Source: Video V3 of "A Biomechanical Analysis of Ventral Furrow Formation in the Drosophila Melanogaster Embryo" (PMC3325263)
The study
The authors film living Drosophila embryos in transverse cross-section, track the shapes of the epithelial cells over time, and compare them with a 2D computer model in which forces in the mesoderm (ventral) and ectoderm (lateral and dorsal) can be set separately. Wild type and several mutants are compared.

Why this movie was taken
It shows the bicoid, nanos, torso-like (bnt) mutant, from mothers homozygous for all three mutations. It lacks anterior-posterior patterning but keeps dorsal-ventral patterning, so cephalic furrow, posterior midgut invagination and germ-band extension are absent. The embryo carries Sqh-GFP (myosin II label; greyscale, brighter means more signal). Single panel, two-photon, one optical section about 110 µm from the posterior end, dorsal up and ventral down. Images were acquired every 45 s; no clock is printed, and whether each movie frame is one acquired image is not stated. Scale bar 20 µm. Printed captions name stages.

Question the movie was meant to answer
How do the cells on the ventral side, and those elsewhere around the section, change shape and position over time when these other movements of the embryo are absent?

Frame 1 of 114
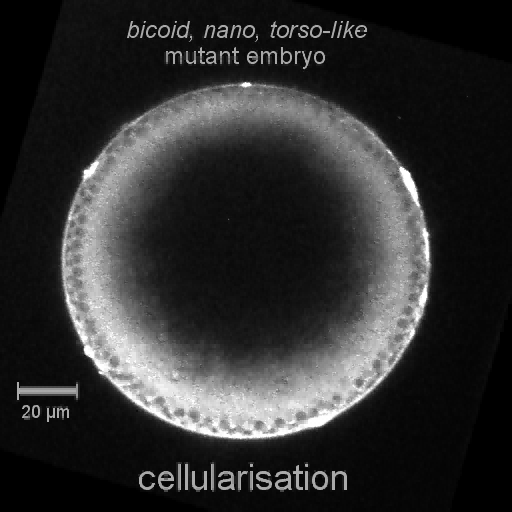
This embryo is still a syncytium beginning to divide itself into cells. The small dark discs just beneath the surface are nuclei that exclude Sqh-GFP, lying in a single row within a myosin-rich peripheral cytoplasm that surrounds the dim, yolk-filled core. In cellularisation, as known from other work, membrane grows inward between neighbouring nuclei while actomyosin gathers at the leading tips, the furrow canals, and later closes the cell bases. Here the nuclei are still round, and I see neither lateral membranes nor a distinct myosin front beneath them, so the process is probably at an early stage. Most myosin remains diffuse in the cytoplasm.

In normal embryos, high nuclear Dorsal then switches on Twist and Snail ventrally, and these direct myosin to the apical cortex so that mesoderm cells constrict, lengthen and fold inward. The bnt mutant keeps this dorsal-ventral programme but lacks the anterior-posterior movements, so the movie tests whether forces within the section are enough to make a furrow, and how lateral and dorsal cells respond.

For now the outline is almost circular, with no ventral flattening or furrow. The stronger ventral signal cannot yet be read as mesodermal myosin activation, because brightness may vary with imaging depth.

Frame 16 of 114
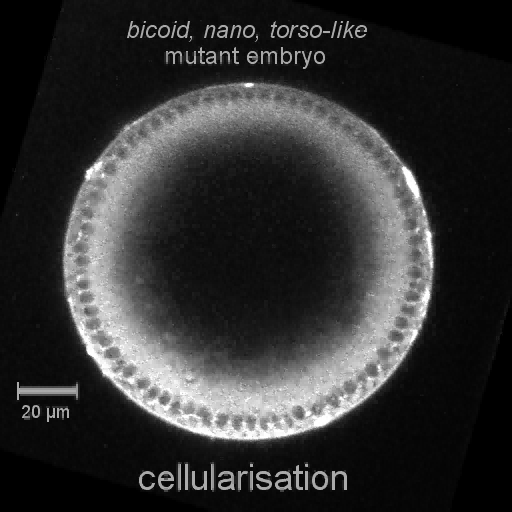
The syncytial embryo is setting up the one-layer order from which its epithelium will be cut. The nuclei are larger, more evenly spaced and a few micrometres deeper, leaving a thicker strip of cytoplasm between them and the surface. The ventral row straightens out early in the interval, and the rest is gradual. This fits interphase after the last syncytial division, when, as known from other work, nuclei import material and swell while microtubules hold them in place.

Between some lateral and ventral nuclei, Sqh-GFP now forms small bright spots and short strands. These are probably myosin gathering at nascent furrow canals, though cytoplasm squeezed between nuclei could add to the pattern. No continuous myosin front lies beneath the nuclei, so the furrows are probably still shallow.

Nuclear ordering occurs around the whole section, dorsal side included, and the outline stays round. This is cell building common to all regions, with no sign yet of mesoderm-specific contraction.

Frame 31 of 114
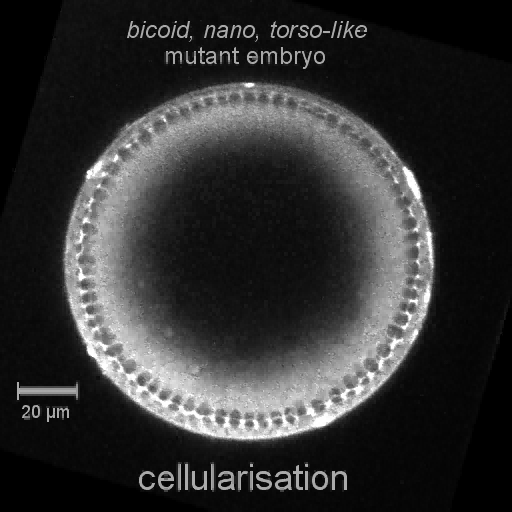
The embryo has assembled its cellularisation front. Sqh-GFP has condensed from spots and short strands into bright foci in most gaps between nuclei. The foci sharpen gradually, first laterally and ventrally, and become clear dorsally only late in the interval. This supports the earlier reading that they mark furrow canals, the leading edges of the ingrowing membrane.

The foci now lie level with the nuclei, so the furrows have probably descended partway along them. Ventrally, strands join neighbouring foci and cross the nuclear row, so some nuclei look divided into inner and outer parts. From other work, myosin forms a hexagonal network with one nucleus in each unit at this stage (PMC4958320), and the section probably cuts along some of its edges. Actual squeezing of nuclei is possible, but cannot be distinguished here.

The nuclei settle about 1.5 µm deeper on all sides, leaving more cytoplasm above them. This shared shift, the round outline and the presence of foci all round still argue for common cell building, without apical mesoderm contraction.

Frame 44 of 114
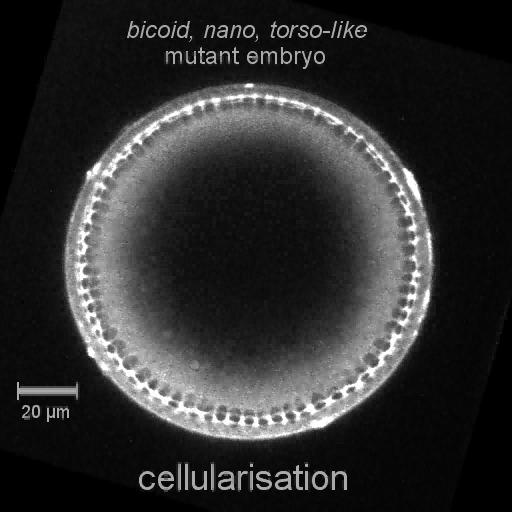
The embryo is joining its separate furrow canals into a continuous actomyosin network. Sqh-GFP foci thicken and link with their neighbours steadily over the interval, and the dorsal side, which lagged earlier, now carries an almost unbroken line. Cytoplasm on both sides of this line dims somewhat, as expected if myosin is being recruited from the diffuse pool, though bleaching could contribute.

The front barely descends. It crosses the nuclear row laterally and ventrally, while dorsally it lies along the outer side of the nuclei, whose visible parts now extend inward from it. This fits the slow phase of cellularisation known from other work, before the front passes the nuclei and ingression speeds up. The ventral front is slightly farther from the surface, so ventral furrows may be a little ahead.

The linked network could put tension around the future cell bases, but the nuclei keep their spacing and the outline stays round. Myosin is still concentrated at the front, with no separate apical build-up distinguishable in the mesoderm.

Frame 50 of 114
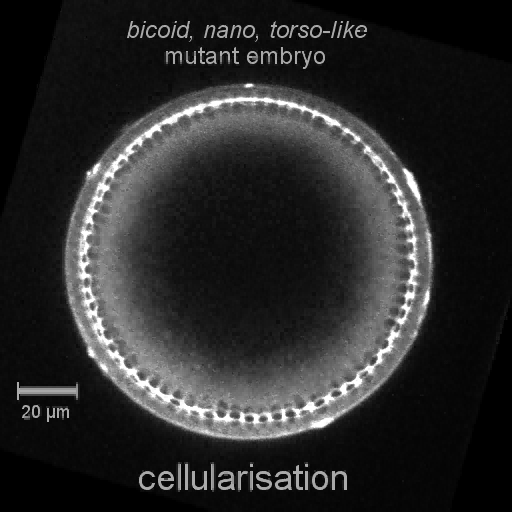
The furrow network is still being consolidated, and it has now begun to move inward slightly. Dorsally, the Sqh-GFP line becomes smoother, more continuous and about a micrometre deeper. Laterally and ventrally the shift is smaller, and separate foci joined by strands remain. The change is gradual, so the embryo is probably still in slow cellularisation.

The dark nuclear profiles inside the front become shorter, especially in the ventrolateral region. The simplest explanation is that the front is moving along the nuclei and leaving less of each one on its yolk side, although nuclear movement or a changing plane through the network could contribute. The smoother dorsal line suggests that actomyosin tension is aligning neighbouring furrow tips, but tension is not measured here.

Cytoplasm on both sides of the front dims a little further, consistent with continued myosin recruitment or bleaching. The ventral surface neither flattens nor gains a distinct apical myosin band, so mesoderm contraction is not yet visible.

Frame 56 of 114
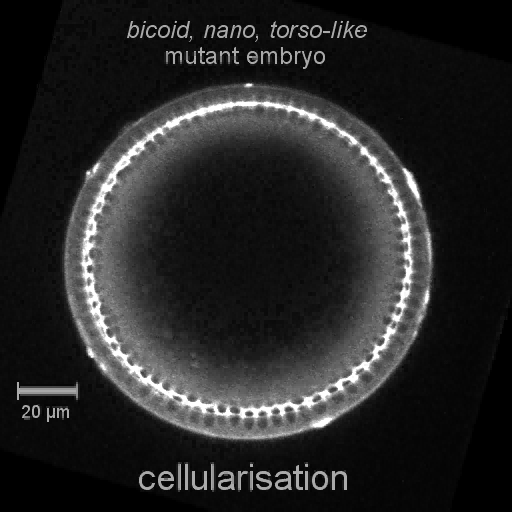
The cellularisation front is now travelling down the nuclei, and the ventral side is pulling ahead. The Sqh-GFP network moves inward steadily, by roughly 2 µm ventrally but only a little over 1 µm dorsally, while the outer surface stays still. Furrow ingression therefore explains the shift better than movement of the whole embryo.

Ventrally and ventrolaterally, the larger nuclear parts emerge as dark profiles on the surface side of the front, leaving small, rounded dark profiles within or just beneath it. These are probably the basal ends of nuclei encircled by the myosin network. This strengthens the earlier reading that the front passes along the nuclei, and the embryo is probably nearing the end of slow cellularisation.

The ventral lead could reflect dorsal-ventral differences in membrane growth or furrow timing, but it is not mesoderm constriction: myosin remains at the basal front, without a new apical band or ventral flattening. The front stays linked around the section as the yolk-side cytoplasm dims further.

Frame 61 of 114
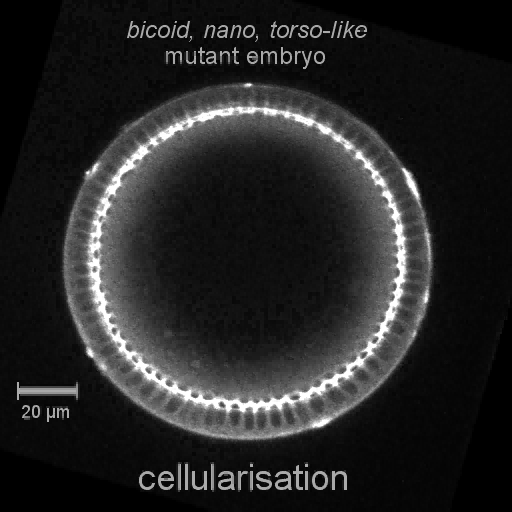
The embryo is now moving its cellularisation front inward everywhere at once, deepening the future cells by roughly 2 µm dorsally and ventrally and slightly more laterally. The dorsal front, which had been lagging, has sped up, so the ventral lead persists but no longer grows. The advance is steady and the outer surface stays still, as expected if the embryo is entering the fast phase of cellularisation, in which new membrane is added to the furrows.

Behind the front, ventral and lateral nuclei form tall dark columns separated by radial strands of Sqh-GFP, and fainter strands appear dorsally. These strands probably mark cytoplasm and cortex along the new lateral membranes. Small dark profiles remain within or beneath the myosin network, so some nuclear ends are probably still being cleared.

The dorsal line becomes beaded and partly double, which weakens my earlier suggestion that its smoothness reflected tension. Ventral cells show no apical myosin band or flattening.

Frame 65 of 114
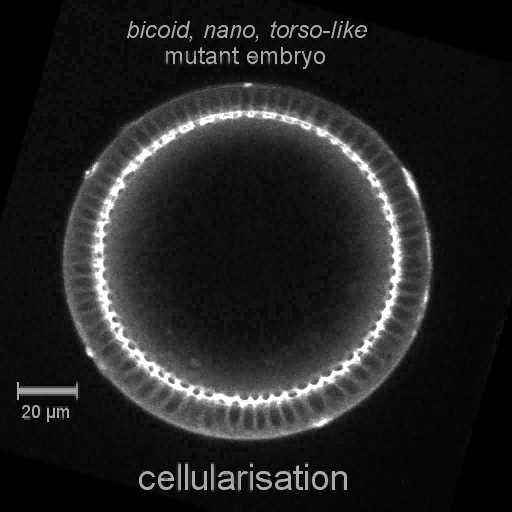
The embryo continues fast, section-wide cellularisation, lengthening the future cells by another 1.5-2 µm while their apical surface stays still. The Sqh-GFP front advances smoothly at about its previous pace. It now lies roughly 13 µm deep ventrally and 10 µm dorsally, so the ventral lead persists. Radial strands between the dark nuclear columns become clearer laterally and dorsally, as expected where new lateral membranes separate the cells. The yolk-side cytoplasm thins and dims, probably because the cells are enclosing it, though myosin recruitment or bleaching may contribute.

The small dark profiles at the front travel inward with it instead of being left behind. This weakens my reading of them as nuclear ends; they are more likely lumens of furrow canals or openings of the basal actomyosin network. Dorsally, this network resolves into short, flattened loops, consistent with myosin around individual cell bases, but closure is not evident.

Myosin remains basal, and ventral cells neither flatten nor constrict apically.

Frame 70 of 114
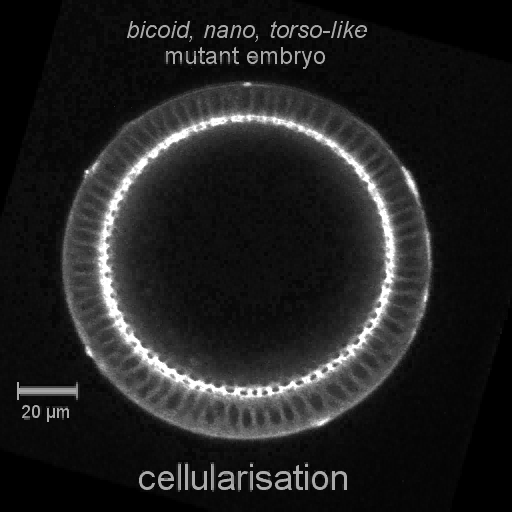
The embryo is still lengthening its cells by fast cellularisation, now fastest ventrally. The Sqh-GFP front advances steadily, by roughly 2.5 µm ventrally but 1.5-2 µm laterally and dorsally, reaching about 15 and 11 µm deep, so the ventral lead widens again. Ventral nuclei do not follow it. A band of cytoplasm opens between them and the front, showing that the furrows have cleared the nuclei and are enclosing the basal part of each cell. Yolk-side cytoplasm dims further as it is probably taken into the cells.

Ventrally, the small dark profiles were partly open toward the yolk; they now become rounder, with myosin all around them, at about one per cell. Furrow-canal lumens remain possible, but openings in a basal actomyosin network reorganising into rings fit well. Such rings precede basal closure in other work, but here they stay open.

The ventral apical surface neither flattens nor gains a distinct myosin band, so the ventral lead still reflects cell building rather than mesoderm contraction.

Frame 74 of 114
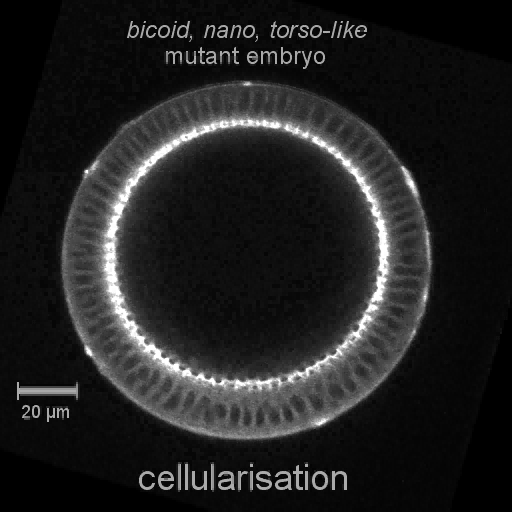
The embryo is still lengthening its cells by fast cellularisation, but the basal myosin of its ventral cells is now being remodelled. The Sqh-GFP front advances steadily, by about 2.5 µm ventrally and laterally but only about 1.5 µm dorsally, so ventral cells are now roughly 18 µm tall and dorsal cells 13 µm. Ventral nuclei stay near the surface, and the band of cytoplasm beneath them widens. Very little bright cytoplasm remains on the yolk side, suggesting that most has been enclosed.

Ventrally, the dark profiles in the front shrink and blur, leaving a thinner, beaded line that is weaker than the lateral myosin. If they are openings in basal rings, the rings may be narrowing. Alternatively, myosin may be leaving the ventral bases, as known from other work in mesoderm cells before furrowing; tilt of the network could also blur them.

The ventral surface remains rounded, without a distinct new apical myosin band, so any basal loss precedes visible apical constriction here.

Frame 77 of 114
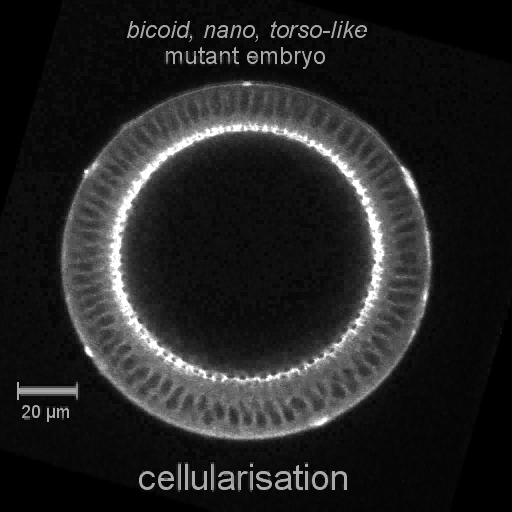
The embryo is extending its lateral membranes in the fast phase of cellularisation, but the ventral furrows are beginning to slow while the dorsal ones speed up. The Sqh-GFP front advances by only a little over 1 µm ventrally, against about 1.5 µm dorsally and nearly 2 µm laterally. The ventral lead therefore stops growing, leaving ventral cells about 20 µm tall and dorsal cells about 15 µm. A band of cytoplasm now widens beneath the dorsal and lateral nuclei, as it did earlier ventrally, so the furrows are clearing the nuclei there too.

As the front moves inward, its circumference shrinks by about 4%, which narrows the cell bases even without active constriction. This offers another reason for the smaller openings in the network, though ring contraction may contribute. The ventral line remains thin, beaded and weaker than the lateral myosin, so a regional difference in basal myosin persists. Whether myosin is being lost there is still unresolved.

Ventral nuclei look slightly less evenly aligned, but the surface stays round without a distinct new apical myosin band.

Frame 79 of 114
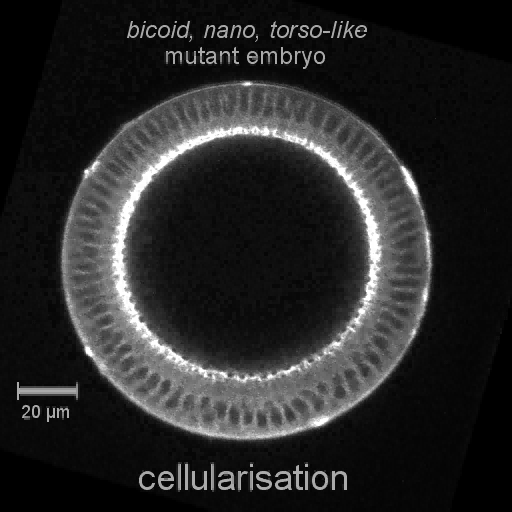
The embryo is still driving its furrows inward, and the dorsal side is now closing the ventral lead. The Sqh-GFP front advances about 1 µm dorsally and laterally but only half as far ventrally, so cells are now roughly 20-21 µm tall ventrally and 16 µm dorsally. Ventral furrows are probably slowing as they near their final depth while the later dorsal ones catch up.

The basal myosin pattern diverges further. Laterally and dorsolaterally, the foci merge into a thicker, more continuous band with fewer distinct openings, as expected if basal rings are narrowing and crowding together on a shrinking circumference. Ventrally, the line remains thin, uneven and broken. General crowding alone should strengthen it there too, so this favours weaker recruitment or loss of basal myosin in the presumptive mesoderm, although network tilt remains possible.

Ventral nuclei stay near the surface, slightly staggered. Cytoplasm and surface alike brighten around the whole section, which is not a ventral myosin build-up. The ventral surface stays round, so constriction is not yet visible.

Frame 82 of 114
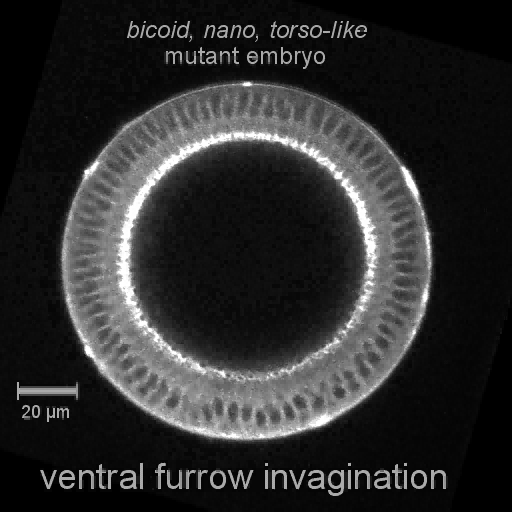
The ventral cells have all but stopped lengthening while the rest of the section catches up. The Sqh-GFP front advances about 1.5-2 µm dorsally and laterally but hardly moves ventrally, so cells are now roughly 21 µm tall ventrally and 17-18 µm dorsally. This supports the earlier suggestion that ventral furrows were nearing their final depth.

Ventral basal myosin fades further into a thin, grainy line, whereas the lateral and dorsal band stays thick and continuous. Because the ventral front is no longer moving, its weakening is better explained by myosin leaving the cell bases than by poor recruitment, as known from mesoderm during furrow formation (PMC6276876).

The ventral cortex and the cytoplasm around the nuclei brighten, but lateral and dorsal cells brighten by almost the same proportion, both at their surface and inside. This is therefore a change of the whole section, perhaps myosin returning to the cytoplasm or an imaging effect, and does not yet show mesodermal apical activation. The ventral nuclear row is less regular. The caption now names ventral furrow invagination, yet the surface remains round, with no measurable flattening or indentation.

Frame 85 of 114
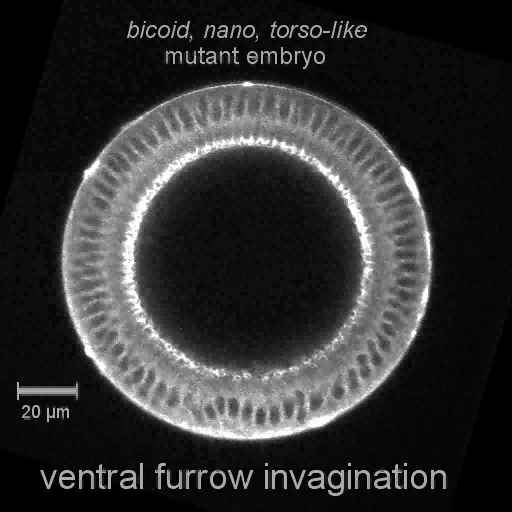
The ventral cells are now clearing myosin from their bases, before any distinct build-up at their apices can be seen. Basally, the Sqh-GFP line breaks into separate dots and short arcs with gaps between them, while the lateral and dorsal bands stay continuous, and the ventrolateral band begins to thin. In other work, mesoderm cells lose basal myosin as they accumulate it apically, and keeping it at the base slows their lengthening and blocks invagination (PMC6276876), so this loss probably prepares the cells to lengthen and widen at their bases.

The ventral surface does brighten, but lateral and dorsal surfaces and the cytoplasm brighten by nearly as much. A mesoderm-specific apical accumulation, expected downstream of Twist and Snail through Rho signalling, therefore cannot be separated from this section-wide change, and the ventral signal is near the upper limit of the display.

The ventral front remains about 21 µm deep, while the dorsal front advances steadily by roughly 2 µm and the lateral front slightly less, so dorsal cells reach about 19 µm. The dorsal and lateral band becomes more beaded but stays strong.

The ventral surface is still rounded, so any apical tension has not yet produced measurable flattening or indentation.

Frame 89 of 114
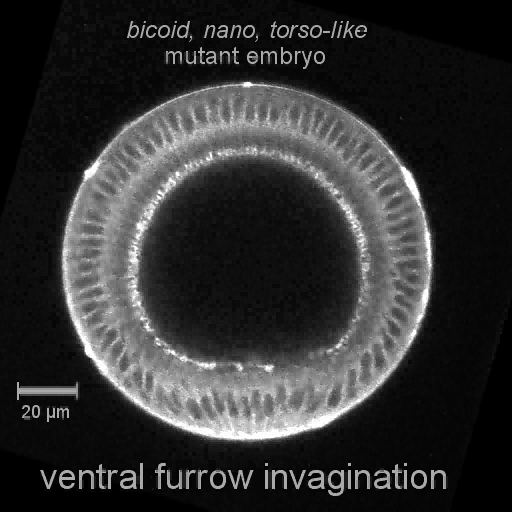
The ventral cells have begun lengthening inward, and their apices are probably starting to constrict, although the surface has not yet folded. Their bases, stalled at about 21 µm, rise mainly late in the interval to roughly 24 µm and flatten the inner contour. Nuclei move 1-2 µm away from the surface and lose their neat row, while radial Sqh-GFP streaks open between them and the ventral cortex. Just beneath the ventral surface the bright layer now begins to thicken more than it does laterally or dorsally, the first sign of apical myosin particular to the mesoderm. Several ventrolateral nuclei appear tilted with their apical ends toward the midline, suggesting that those cells are being pulled that way. Apical constriction pushing cytoplasm and nuclei basally, at roughly constant cell volume, explains these changes together better than resumed cellularisation, though apical widths are not resolved here.

Ventral basal myosin now survives only as scattered segments with wide gaps, which should let the bases expand. The loss is uneven, with one ventral flank cleared before the other. Dorsal cells lengthen steadily to about 22-23 µm, and dorsal and lateral basal myosin also dims, so basal myosin loss is no longer purely ventral. The outer outline stays round, without an indentation.

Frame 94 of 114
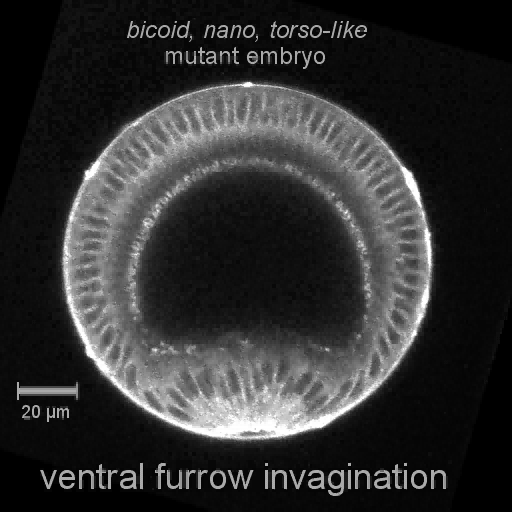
The ventral cells are now constricting apically, and furrow formation has begun. At the midline they lengthen from about 24 to 32 µm, while their nuclei move inward by roughly 8 µm. These nuclei and the radial Sqh-GFP strands between them fan out from a bright apical patch, as expected of wedge-shaped cells with narrow apices and broad bases. Apical myosin is probably squeezing cytoplasm and nuclei basally, while the almost complete loss of ventral basal myosin lets the bases expand into the yolk.

Late in the interval, a thin dark gap opens between the midline cells and the unmoving outer line, probably the vitelline envelope: the first shallow indentation. The round outline cited earlier was therefore a poor test for folding.

Ventrolateral cells tilt toward the midline and their layer thins slightly, suggesting that they are being pulled. Lateral height barely changes, while dorsal cells reach about 26 µm and their basal myosin dims. The mutant can thus start a furrow without the missing anterior-posterior movements.

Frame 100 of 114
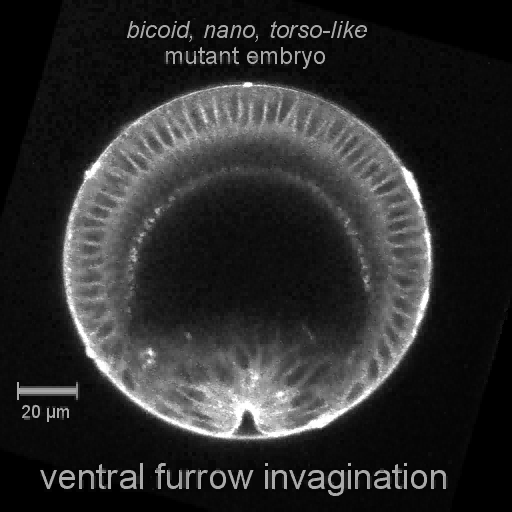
The ventral cells are now turning apical constriction into true inward folding. The midline apices sink from a shallow slit to a furrow roughly 9-10 µm deep, slowly at first and fastest at the end, while the mouth narrows and the rounded floor sharpens into a peak. Apical Sqh-GFP lines the furrow and the flanking cells converge on it, so neighbouring apices are probably being drawn in by tension in a shared cortex.

Midline cells lengthen little more, and may shorten to about 28 µm late on as their apices descend beneath bases that hardly rise. Such shortening accompanies invagination in other work and could help push the furrow in, but the basal edge is blurred here.

Ventrolateral nuclei tilt further, some almost parallel to the surface, as expected of cells pulled toward the midline. Lateral cells barely change height. Dorsal cells reach about 28 µm instead of thinning, so no dorsal stretching is evident yet. Dorsal basal myosin is now very faint, and the remaining lateral band retreats from its ventral ends.

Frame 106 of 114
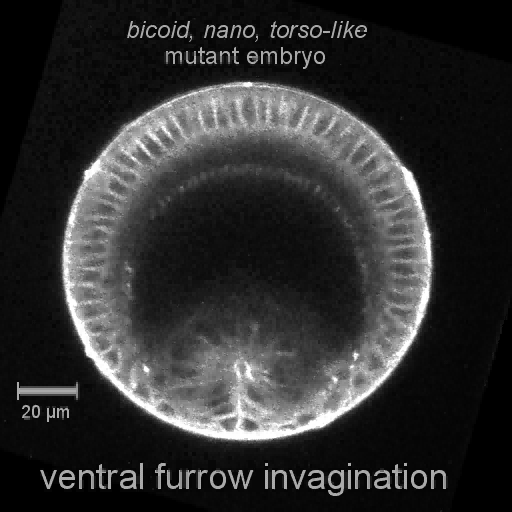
The ventral furrow has closed into a tube, and the mesoderm is now carried inward as a folded mass. First the furrow walls come together from the floor outward, leaving a narrow slit and then a small ventral gap that seals. The apices keep descending, fastest early on, from about 10 to nearly 25 µm deep. They now surround a small Sqh-GFP-lined lumen, connected to the surface by a midline seam of apposed apical membranes.

The mesodermal bases, which hardly rose before, now bulge roughly 10 µm further into the yolk, though their edge is faint. The apices travel farther than the bases, so midline cells have probably shortened by about 5 µm, consistent with the shortening and basal widening that accompany tube formation in other work (PMC6276876).

The ectoderm now slides ventrally on both sides, by roughly 5-6 µm at mid-flank and more than 10 µm beside the furrow, so cells arriving at the ventral surface are probably ectodermal or mesectodermal. The dorsal sheet between the flanks consequently widens by nearly a tenth. Dorsal cells peak at about 29 µm and have only just begun to shorten, while lateral cells shorten by 1-2 µm. In other work too, bnt ectoderm moves ventrally as a cohort and dorsal cells widen (PMC4846315). Lateral basal myosin dims further, leaving bright remnants beside the mesoderm. Full internalisation in this section therefore does not need the missing anterior-posterior movements.

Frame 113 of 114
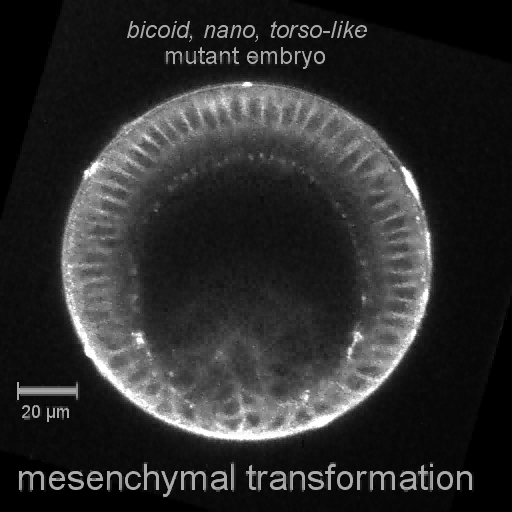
The internalised mesoderm is losing its tubular epithelial organisation, while ectoderm closes over it. The Sqh-GFP-lined lumen first rounds up, then shrinks, fades and disappears, and the midline seam shortens from about 20 to 10 µm. Faint, diverging strands replace the radial array, so the cells have probably lost their shared apical focus. In other work, Snail-dependent junction loss and FGF signalling drive this transition and the later spreading. Junctions are not labelled, spreading is not evident, and poor signal at this depth may hide outlines.

The ectoderm keeps moving ventrally although the furrow is already closed, as reported for bnt embryos elsewhere (PMC4846315). Its bright basal remnants shift toward the midline by roughly 5-7 µm on both sides, whereas the nuclear rows move farther on one flank than on the other. Ventrolateral ectoderm, previously stretched and tilted, regains rounder nuclei and a more regular row.

Dorsal cells shorten steadily from about 28 to 24 µm, while lateral cells lengthen slightly. The dorsal sheet widens further over the same minutes, so the dorsal cells are probably being stretched between the two ventrally moving flanks, although active flattening could add to this. It occurs without germ-band extension.

